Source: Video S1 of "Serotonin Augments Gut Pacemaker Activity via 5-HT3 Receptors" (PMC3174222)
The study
The authors isolate muscle with its myenteric plexus from the ileum of young BALB/c (wild-type) mice and test whether and how serotonin (5-HT) acts on interstitial cells of Cajal (ICC), the pacemaker cells of the gut, using calcium imaging and electrode arrays.

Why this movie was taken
It is the control recording, before 5-HT, from an intact muscle segment (about 5 x 20 mm) rather than the cultured cell clusters used for most of the imaging; a companion movie shows 5-HT. The tissue is loaded with the calcium dye Fluo-3 (brighter when calcium rises) and bathed in 1 µM nifedipine and 250 nM TTX to suppress smooth muscle and nerve activity. Single panel of pseudocoloured ratio images (fluorescence divided by a basal image): black is a ratio of about 1; blue-purple through red and yellow to white presumably means increasing calcium. The tissue is larger than the frame. Images were acquired every 300 ms; the file repeats frames, and no clock or scale bar is printed.

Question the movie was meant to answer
Where in the field, and with what timing, does calcium change in the unstimulated muscle preparation?

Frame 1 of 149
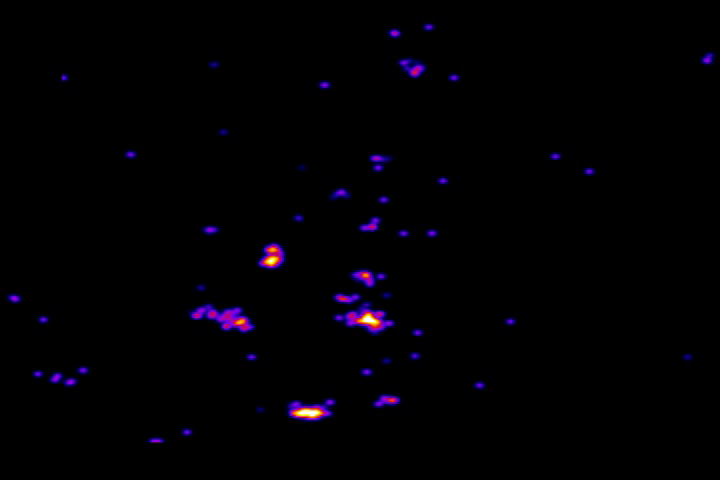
This sheet of mouse ileum keeps its smooth muscle layers together with the myenteric plexus, the nerve network lying between them. From other work, ICC form a gap-junction-coupled network around this plexus. Their endoplasmic reticulum releases calcium through IP3 receptors, which opens calcium-activated chloride channels (ANO1) and depolarises the cells. The resulting slow waves spread into smooth muscle, where L-type channels admit calcium and drive contraction. Here nifedipine blocks those channels and TTX blocks sodium-channel-dependent nerve firing, so the remaining calcium activity should come largely from ICC. Fluo-3 is not cell-specific, however, so glia, neurons or residual muscle activity could still contribute. The recording sets the unstimulated baseline for asking whether 5-HT, released in the gut mainly by enterochromaffin cells and by some enteric neurons, alters pacemaking.

At this moment only small, separate parts of the tissue hold calcium well above basal. A few clusters near the middle and one toward the lower edge have the highest ratios, while most of the tissue sits near baseline. The faintest isolated specks may be ratio noise. No continuous wavefront links the clusters, so activity is local at this instant. They could be independent sites or the start or end of a coordinated rise; one frame cannot say which.

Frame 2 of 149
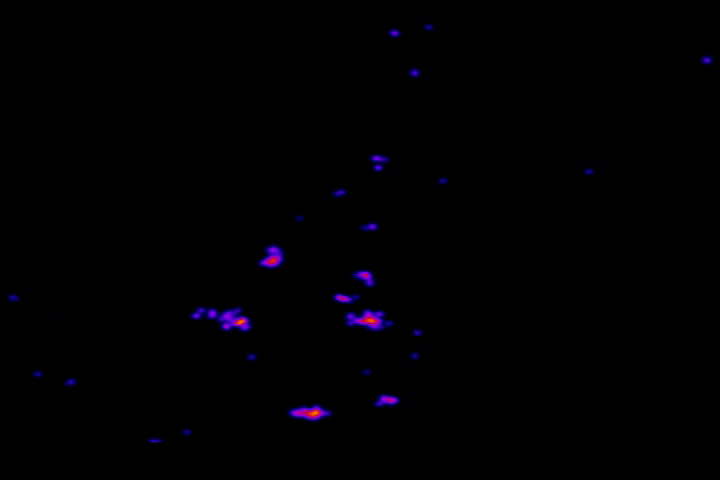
Calcium is falling at nearly every active site at once, with no new site lighting up and no front moving between them. The brightest clusters, near the middle and toward the lower edge, drop from the top of the scale to intermediate ratios but keep their positions and rough outlines. This fits cells clearing calcium in place, probably through SERCA uptake into the endoplasmic reticulum and extrusion across the plasma membrane, after a release that peaked at or before the first frame.

A shared fall across separate clusters could mean that coupled ICC are leaving a common calcium rise together, but a field-wide change in illumination or focus would look similar. The decline is uneven: the cluster left of centre keeps much of its core signal, which weakly favours local differences in clearance. One step cannot separate decay from fluctuation.

Several faint specks persist in the same places, so random noise, suggested earlier, does not explain them all; they may be small cell parts or fixed ratio artefacts.

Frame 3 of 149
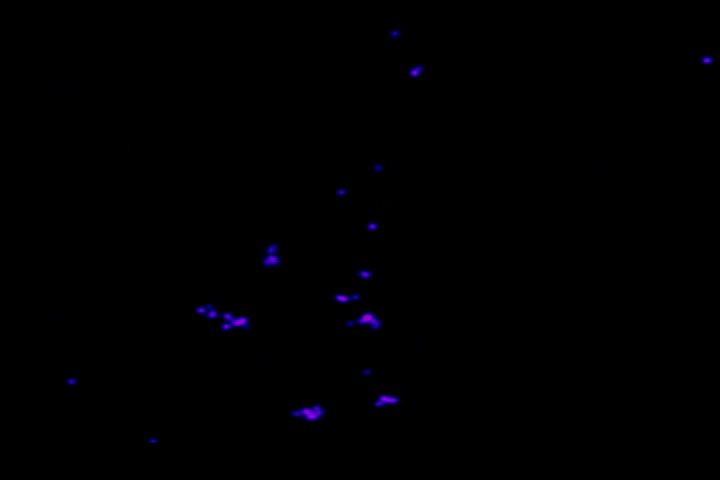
The active sites go on losing calcium together. This second consecutive fall makes recovery from a shared calcium rise more likely than fluctuation. All the strong clusters now sit at low ratios, and their edges drop below the display floor, leaving small separate spots where calcium was highest. The cells are probably still returning calcium to the endoplasmic reticulum and pumping it out. No front moves between the clusters.

The largest drops occur where calcium was highest, while weaker sites, such as the short one just above the central cluster and the one near the lower edge, change less. This is what decay toward a common baseline would produce. The cluster left of centre has fallen to about the peak level of its neighbours, but it started lower and keeps roughly a quarter of its initial signal against about a seventh elsewhere, so slower local clearance there remains possible.

Two specks, near the top and far to one side, do not dim, which argues against a uniform loss of light. A focus shift remains possible. Synchronous decay fits coupled ICC, but only another rise could test whether they fire together.

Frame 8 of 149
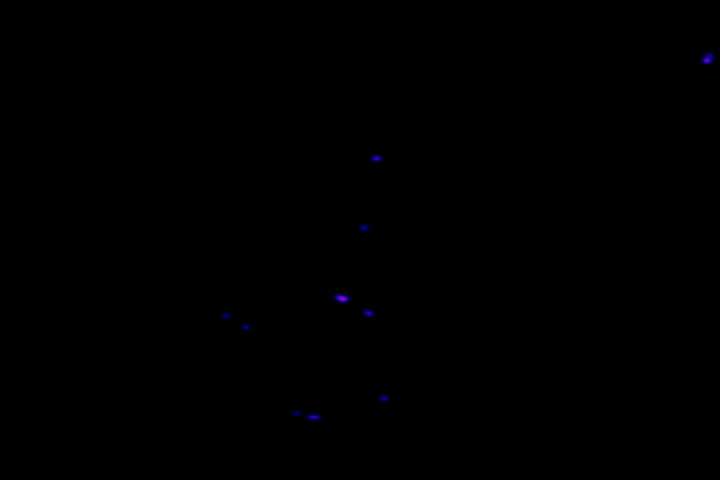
The tissue is settling into a quiet phase, as cells finish clearing calcium and no site starts a new rise. Most former clusters are reduced to a few spots just above the display floor, and the site above and left of the central cluster has vanished. Uptake by SERCA and extrusion probably still drive this, with release now low.

The sites do not fall in perfect step. The central cluster loses most of its signal first, while the core left of centre holds its level slightly longer and then drops. This supports small local differences in clearance, or in when release ended, and argues against a uniform lighting change.

The short site just above the central cluster barely declines, and neither does the far lateral speck. They may be cells with sustained calcium or fixed ratio artefacts. The speck near the top, which I used as evidence against light loss, has disappeared, so only the lateral one still supports that point. Other faint specks come and go like noise. A synchronous pacemaker rhythm remains untested until calcium rises again.

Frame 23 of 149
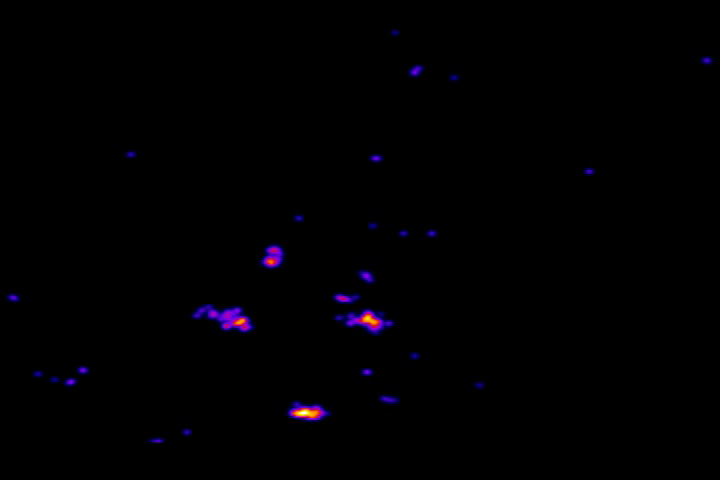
After a quiet pause, the same group of cells fires again, which supports coordinated pacemaking. The central cluster, the one left of it and the site near the lower edge all rise slightly just before this frame, then climb steeply together to high ratios. The site above and left shows no clear early rise and joins during the climb. A lag or a threshold effect could explain that, and no travelling front is resolved.

The upstroke is faster than the earlier decay, as expected if IP3 receptors release calcium regeneratively while SERCA and extrusion clear it more slowly. Coupled ICC, entrained through voltage and gap junctions, are the likely source, but the dye cannot prove it. Return to the same sites argues against random fluctuation; one repeat does not establish a period.

The short site above the central cluster disappeared during the pause and returns now, so it is not the fixed artefact I considered. The far lateral speck flickers through the pause and brightens modestly with this rise, so it is weak evidence about illumination and not clearly independent of the rhythm.

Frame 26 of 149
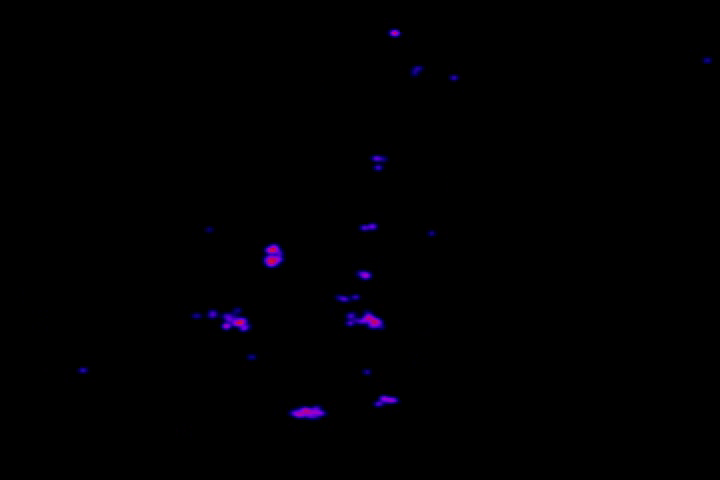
The active cells pass their calcium peak and begin clearing it, but not all at once. The site near the lower edge is already declining while the site above and left is still climbing. The central cluster and its left neighbour stay near their peak for that moment, then all four fall together. The late starter, above and left, also peaks late, and it falls less than the others, so it now matches the left neighbour for the highest ratio although its peak was not the highest. This favours a real phase lag over the threshold effect I suggested. Opposite changes at the same moment are also hard to explain by illumination alone.

Coupled ICC probably fire with short delays, as gap junctions and voltage entrain release from separate stores, and SERCA and extrusion then take over. Small sites above the central cluster also strengthen after the lower site peaks, and one near the top is stronger only now, hinting at upward spread. However, the small site beside the lower cluster also strengthens late, so the order is not a simple wave.

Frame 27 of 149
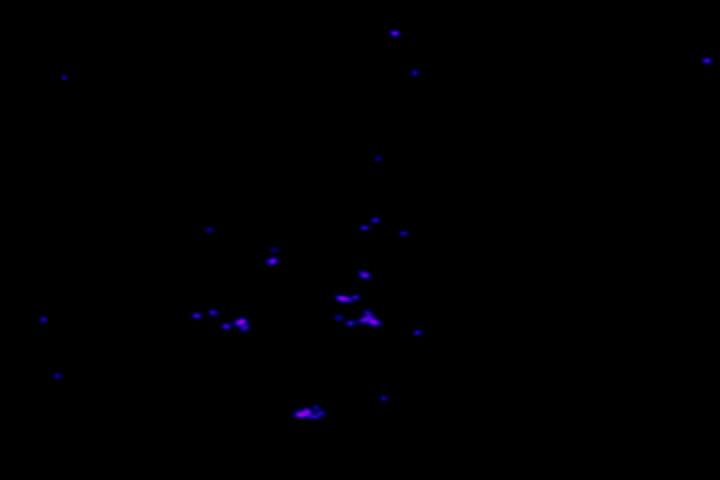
The cells are now in the main clearance phase, and calcium falls at all four principal sites within a single frame step. Release has probably largely ended, leaving SERCA uptake and extrusion to dominate, as after the first rise.

The late starter, above and left of the central cluster, now falls most steeply, from one of the two highest ratios to a small remnant, while the other three sites keep more of their cores. Its late peak therefore does not bring a late recovery. It also vanished early after the first rise, so an abrupt end to release or fast clearance may be a stable local property.

The short site just above the central cluster goes the other way and strengthens slightly, which argues against a uniform light loss; it also declined little last time, so its kinetics may be slower. The small sites toward the top dim along with the rest, which weakens my hint of upward spread.

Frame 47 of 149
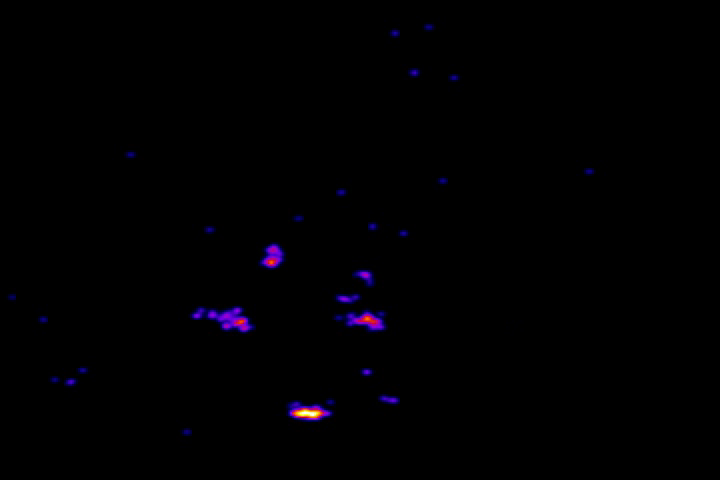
The same pacemaker group empties its calcium, rests, and fires a third time. After the second transient, all four principal sites fall nearly to baseline and stay quiet apart from brief flickers, probably while SERCA refills the endoplasmic reticulum and IP3 receptors recover from inactivation. The four sites are then strongly active again. Only two of every three file frames are new images, so about 16 images separate this rise from the last. At the stated 300 ms per image that is about 4.8 s, close to the 4.6 s electrical period measured in wild-type mouse ileum under the same two drugs (PMC3790767), which makes a shared ICC rhythm more credible.

The lower site now reaches the top of the scale, while the central cluster, its left neighbour and the late starter are intermediate. Just before the climb, faint specks appear at the first three sites but not at the late starter, as before the second rise. Since the lower site declined first last time, it may lead this upstroke too, but it could equally have a larger release.

Small sites near the lower cluster strengthen as well, so recruitment extends beyond the main four. The short site above the central cluster outlasted the main cores by about one image before fading, which fits somewhat slower kinetics there. The far lateral speck fades out early in this rest.

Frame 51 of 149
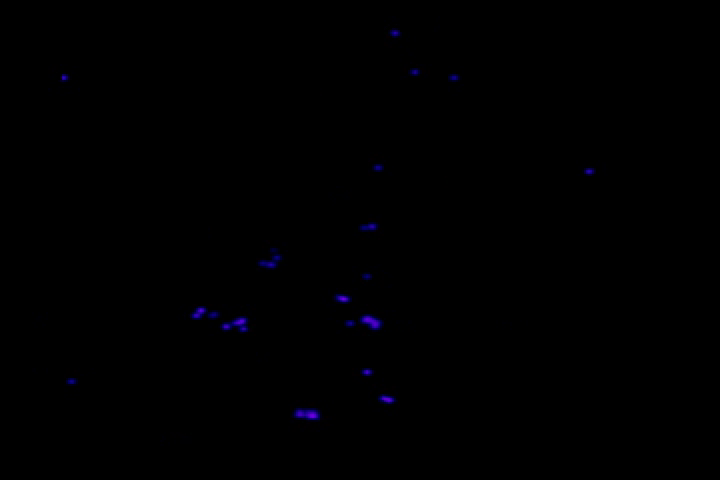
The pacemaker group completes its third transient in the same staggered order as the second. Calcium in the lower site is already easing while the central cluster, its left neighbour and the late starter, above and left, are still rising; all four then fall together. This repeat makes a stable phase lag more likely than chance, as expected if coupled ICC are entrained with short delays. It supports an early peak at the lower site, but its larger release could still be part of the difference, and its onset was not clearly resolved.

Small sites toward the top again strengthen after the lower site peaks, partly reviving my hint of upward spread. The small site beside the lower cluster also peaks late again, so recruitment still does not simply follow distance.

Clearance, probably by SERCA and extrusion, now dominates. The late starter again nears baseline first, while the other three keep small cores, so its abrupt recovery looks like a local property. Its peak falls further below the central cluster's than last time, when the two nearly matched, so release size varies between cycles.

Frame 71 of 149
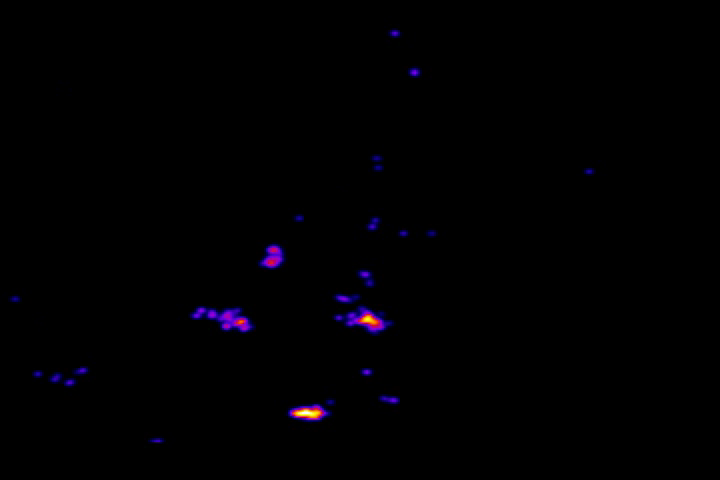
The pacemaker group completes another cycle, emptying almost fully and then firing a fourth time. Calcium at the late starter and then the lower site drops below the display floor soon after the last note, while the central cluster and its left neighbour keep only faint remnants. After this rest, the lower site rises first: it already holds a clear core while the other three show only traces, and then all four climb steeply within one image. Its early phase is therefore an early onset and not only a larger release. The new rise comes about as long after the third as that followed the second, just under 5 s, which strengthens the case for a regular rhythm, probably set in coupled ICC by cycles of store release, SERCA refilling and IP3 receptor recovery.

The lower site is again highest, near the top of the scale, then the central cluster, with the other two intermediate, much as in the third episode.

Several small sites near one lateral edge are active with the core, as they were in the earlier episodes, so they seem to be regular members of the group. The lateral speck I first followed has gone. A second lone speck on that side, present during the last episodes, vanished in the rest and has returned, so it may partly follow the rhythm.

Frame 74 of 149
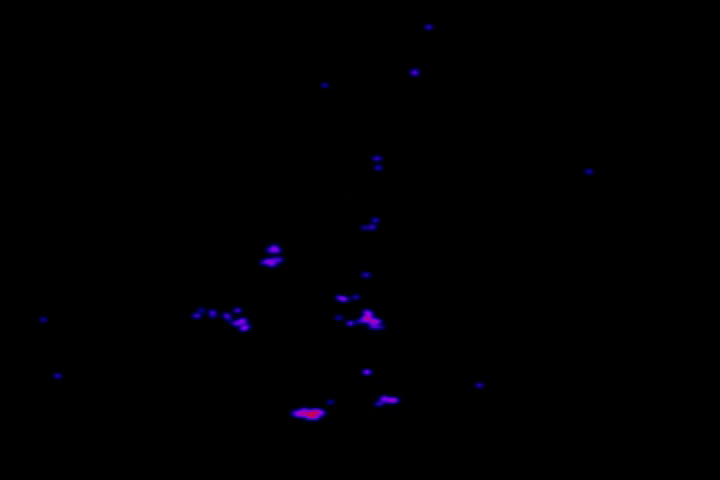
The pacemaker group ends its fourth transient in a similar staggered order, with release giving way to clearance at different times across the sites. Calcium in the lower site falls first and the central cluster eases slightly, while the left neighbour holds and the late starter, above and left, is still climbing; all four then drop together. A third cycle with the late starter peaking after the lower site makes a stable phase lag the best reading, and larger release at the lower site alone would not explain it. Coupled ICC entrained with short delays would probably behave this way.

The small site beside the lower cluster again strengthens late, so peak order still does not simply follow distance. The small sites near the lateral edge instead fade along with the lower site, perhaps sharing its early phase.

The late starter falls steeply but now keeps about as much calcium as the left neighbour, so my claim that it nears baseline first does not hold this cycle, at least so far.

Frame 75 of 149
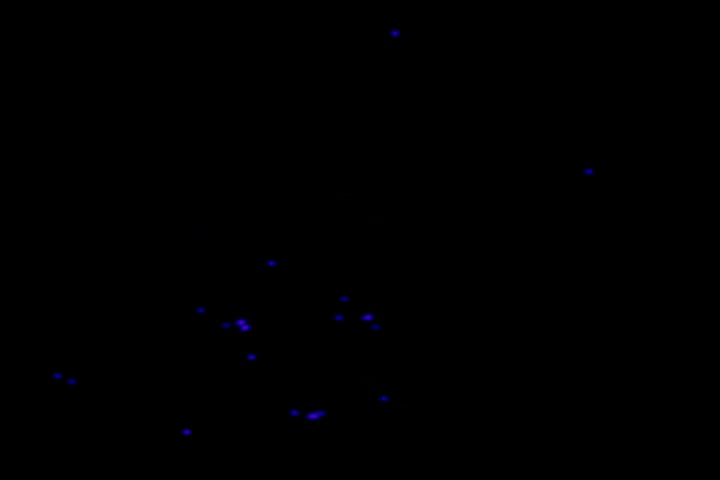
The pacemaker cells are now deep in clearance: all four principal sites lose most of their calcium in a single frame step. The lower site makes the largest drop, from an intermediate ratio to faint remnants, and the central cluster shrinks to small faint spots. The fall is steepest where calcium was highest, so the staggered peaks converge on a nearly shared return to baseline. Release has probably shut off across the coupled ICC, leaving SERCA uptake and extrusion to empty the cytosol, although the display floor exaggerates how abruptly sites vanish.

The late starter is down to one faint spot while the left neighbour keeps two slightly stronger cores, so its earlier return toward baseline does hold this cycle, contrary to my last note. Most of the small sites toward the top disappear too, as expected if they belong to the same rhythm, although one at the very top flickers on. The lone lateral speck does not dim in this step, but it sits so close to the display floor that this says little about whether it follows the rhythm.

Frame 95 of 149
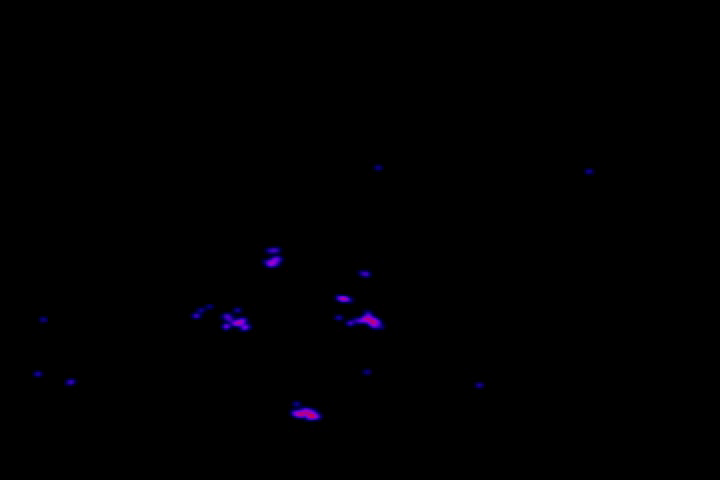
The pacemaker group completes its reset and begins a fifth transient. Clearance takes all four sites below the display floor. The left neighbour drops out, then flickers back as a faint row of specks that outlasts the rest, so a slower tail there, through slower SERCA uptake, slower extrusion or lingering release, is only weakly supported. After a fully quiet rest, all four sites appear within one image at low to intermediate ratios. They do so close to 5 s after the fourth rise, slightly longer than the earlier intervals. A steady rhythm is now well supported, probably paced by store refilling and IP3 receptor recovery in coupled ICC.

The lower site is still the highest but only just above the central cluster, and the late starter is the weakest. This could be smaller release or an image caught early in the rise. The short site above the central cluster is strong relative to the core, and a few of the small sites near the lateral edge are active again. The lone lateral speck vanished during the rest and returned with the core, so a link to the rhythm gains some support.

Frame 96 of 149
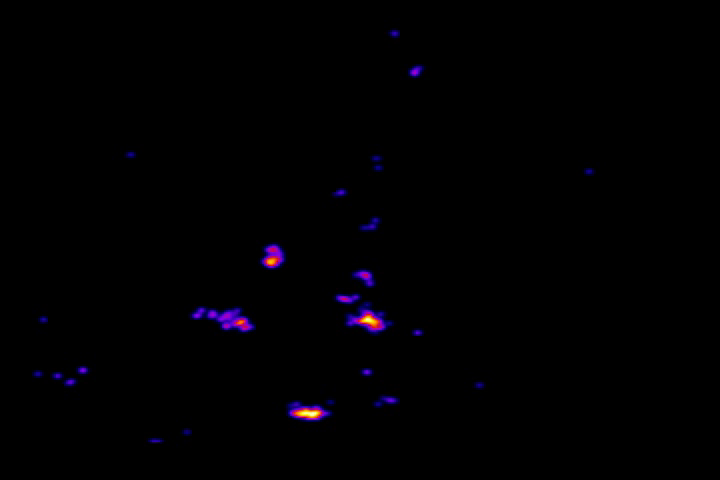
The pacemaker cells are in the steep release phase of their fifth transient, with calcium jumping at all four principal sites within one frame step. The lower site and central cluster climb from intermediate ratios to near the top of the scale, while the left neighbour and late starter rise less far. In ICC, voltage-gated calcium entry, mainly through T-type channels, triggers store release at many sites in synchrony (PMC7093646). A similar mechanism would explain this near-simultaneous surge despite nifedipine, with any delays between the main sites too short to resolve here. The previous frame therefore caught a rise in progress, so its modest lower-site ratio was no evidence of smaller release.

Weaker sites join only now: several toward the top, one beside the lower cluster and more near the lateral edge. Excitation could be spreading outward from the core, but small transients would also cross the display floor later, and recruitment in several directions argues against a single upward wave. The short site above the central cluster gains proportionally less than the core and the lone lateral speck does not change, so the rise is not a uniform increase in light.

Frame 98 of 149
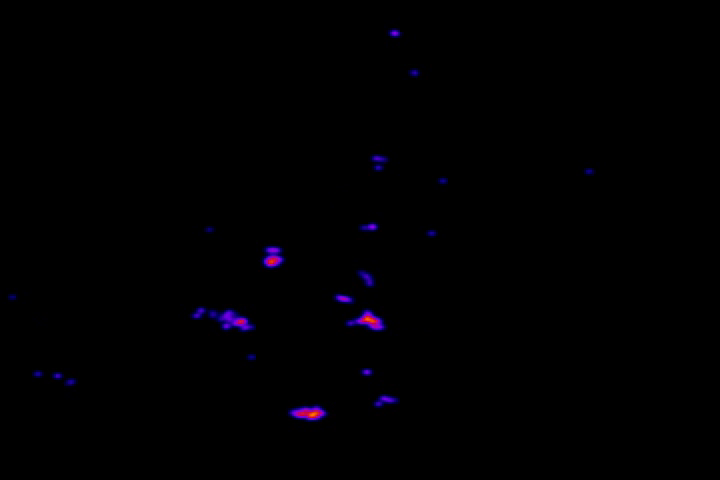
The pacemaker group passes the peak of its fifth transient and starts clearing calcium. All four principal sites are lower, and the lower site and central cluster lose most, from near the top of the scale to intermediate ratios. In the coupled ICC, SERCA uptake and extrusion now probably exceed release.

The late starter, above and left, peaked in the same image as the lower site this time and has also fallen, though by somewhat less. No separate image lies between the peak and this decline, so any lag here is shorter than the image interval. This cycle therefore does not show the clear delay seen before, although the smaller drop would fit a slightly later phase.

Weaker sites diverge. Two groups above the central cluster and the topmost speck strengthen or hold, and the small site beside the lower cluster gains slightly, while another upper site dims and one disappears. Late activity is therefore patchy, which again weakens a simple upward wave. Sites near the lateral edge fade with the core, as in the fourth cycle.

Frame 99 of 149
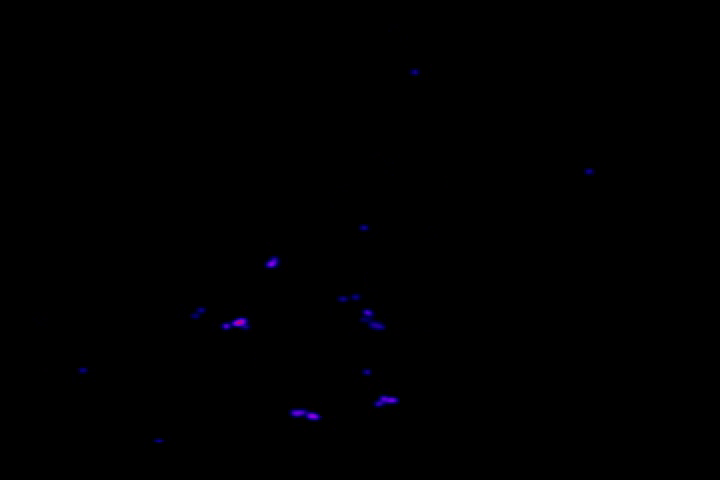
The pacemaker group is now in the steep clearance phase of its fifth transient, with all four principal sites losing calcium within one frame step. Release has probably largely ended across the coupled ICC, leaving SERCA uptake and extrusion to dominate.

The central cluster falls furthest, to faint remnants, while the lower site breaks into two modest spots and the late starter shrinks to one. The late starter therefore does not lead the return to baseline this cycle, so that order varies and is less of a fixed local property than I suggested. The left neighbour, which had the weakest peak, now keeps the highest core, which again supports a slower tail there.

The small site beside the lower cluster holds or slightly gains while the core collapses, matching its late phase in earlier cycles and arguing against a uniform light loss. Most small sites toward the top fade or vanish, so their late activity is brief.

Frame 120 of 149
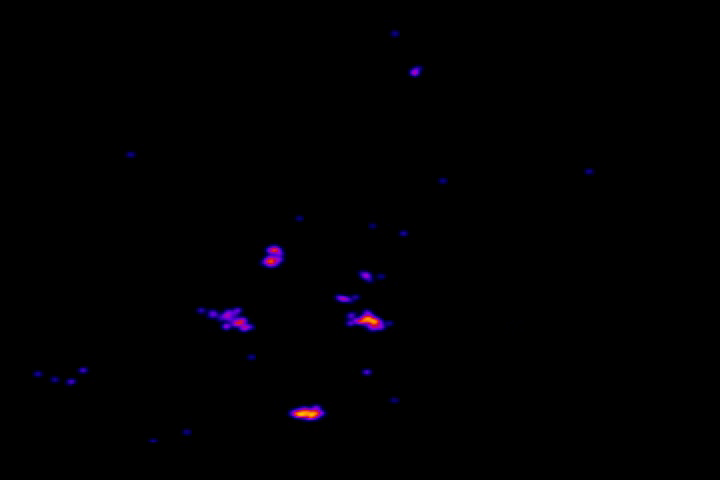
The pacemaker group rests completely and then fires a sixth time, with calcium high again at all four principal sites. During the rest the tissue falls silent, with long stretches in which almost no site rises above the display floor. Just before the climb only faint spots at the lower site and at the short site above the central cluster appear, so the lower site again leads the main group. The new rise comes about 4.9 s after the fifth. A regular rhythm in coupled ICC, probably paced by store refilling and IP3 receptor recovery, gains support.

The lower site and central cluster again reach the highest ratios, while the late starter and left neighbour are lower, as in the fifth rise. Relative amplitude is therefore partly repeatable, perhaps because of local store content or the number of cells contributing.

The small site beside the lower cluster goes the opposite way: it was clear during the last decay and is now barely visible. That fits its late phase, and suggests the core is still rising or near its peak. Small lateral-edge sites are active with the core again. The lone lateral speck disappears during the rest and returns with the core, as it would if it follows the rhythm.

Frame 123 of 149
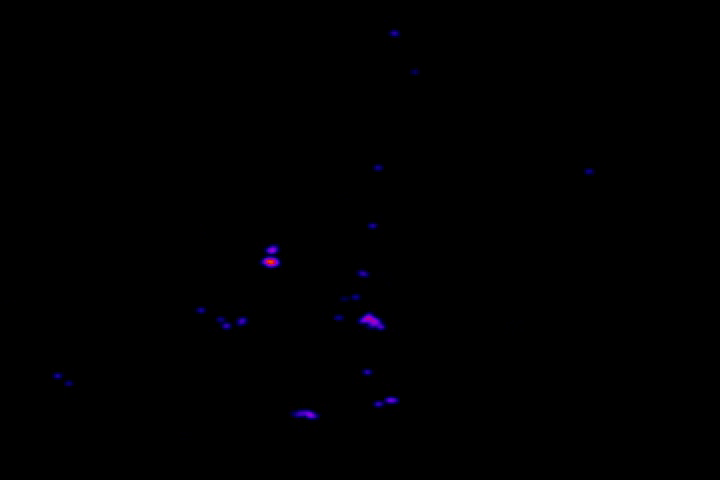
The pacemaker group passes its sixth peak in staggered order and then enters clearance. Calcium at the lower site and left neighbour eases first, the central cluster holds near its peak, and the late starter, above and left, climbs a little further. All four then fall, but the late starter loses only about half its signal while the other three lose two-thirds or more. Its lag, unresolved in the fifth cycle, is therefore visible again in both peak and decline, which strengthens the case for a phase delay among coupled ICC. Release has probably given way to SERCA uptake and extrusion. The peak itself is about a quarter lower than the fifth.

The late starter now keeps the highest core, while the left neighbour is reduced to faint specks. This contradicts the slower tail I proposed for the left neighbour: recovery order varies between cycles and may partly follow when, and how strongly, each site last released calcium.

The small site beside the lower cluster rises sharply while that cluster eases, then declines only partly, repeating its late phase. A few upper specks also strengthen or appear late, but another near the top fades, so no coherent upward wave is resolved.

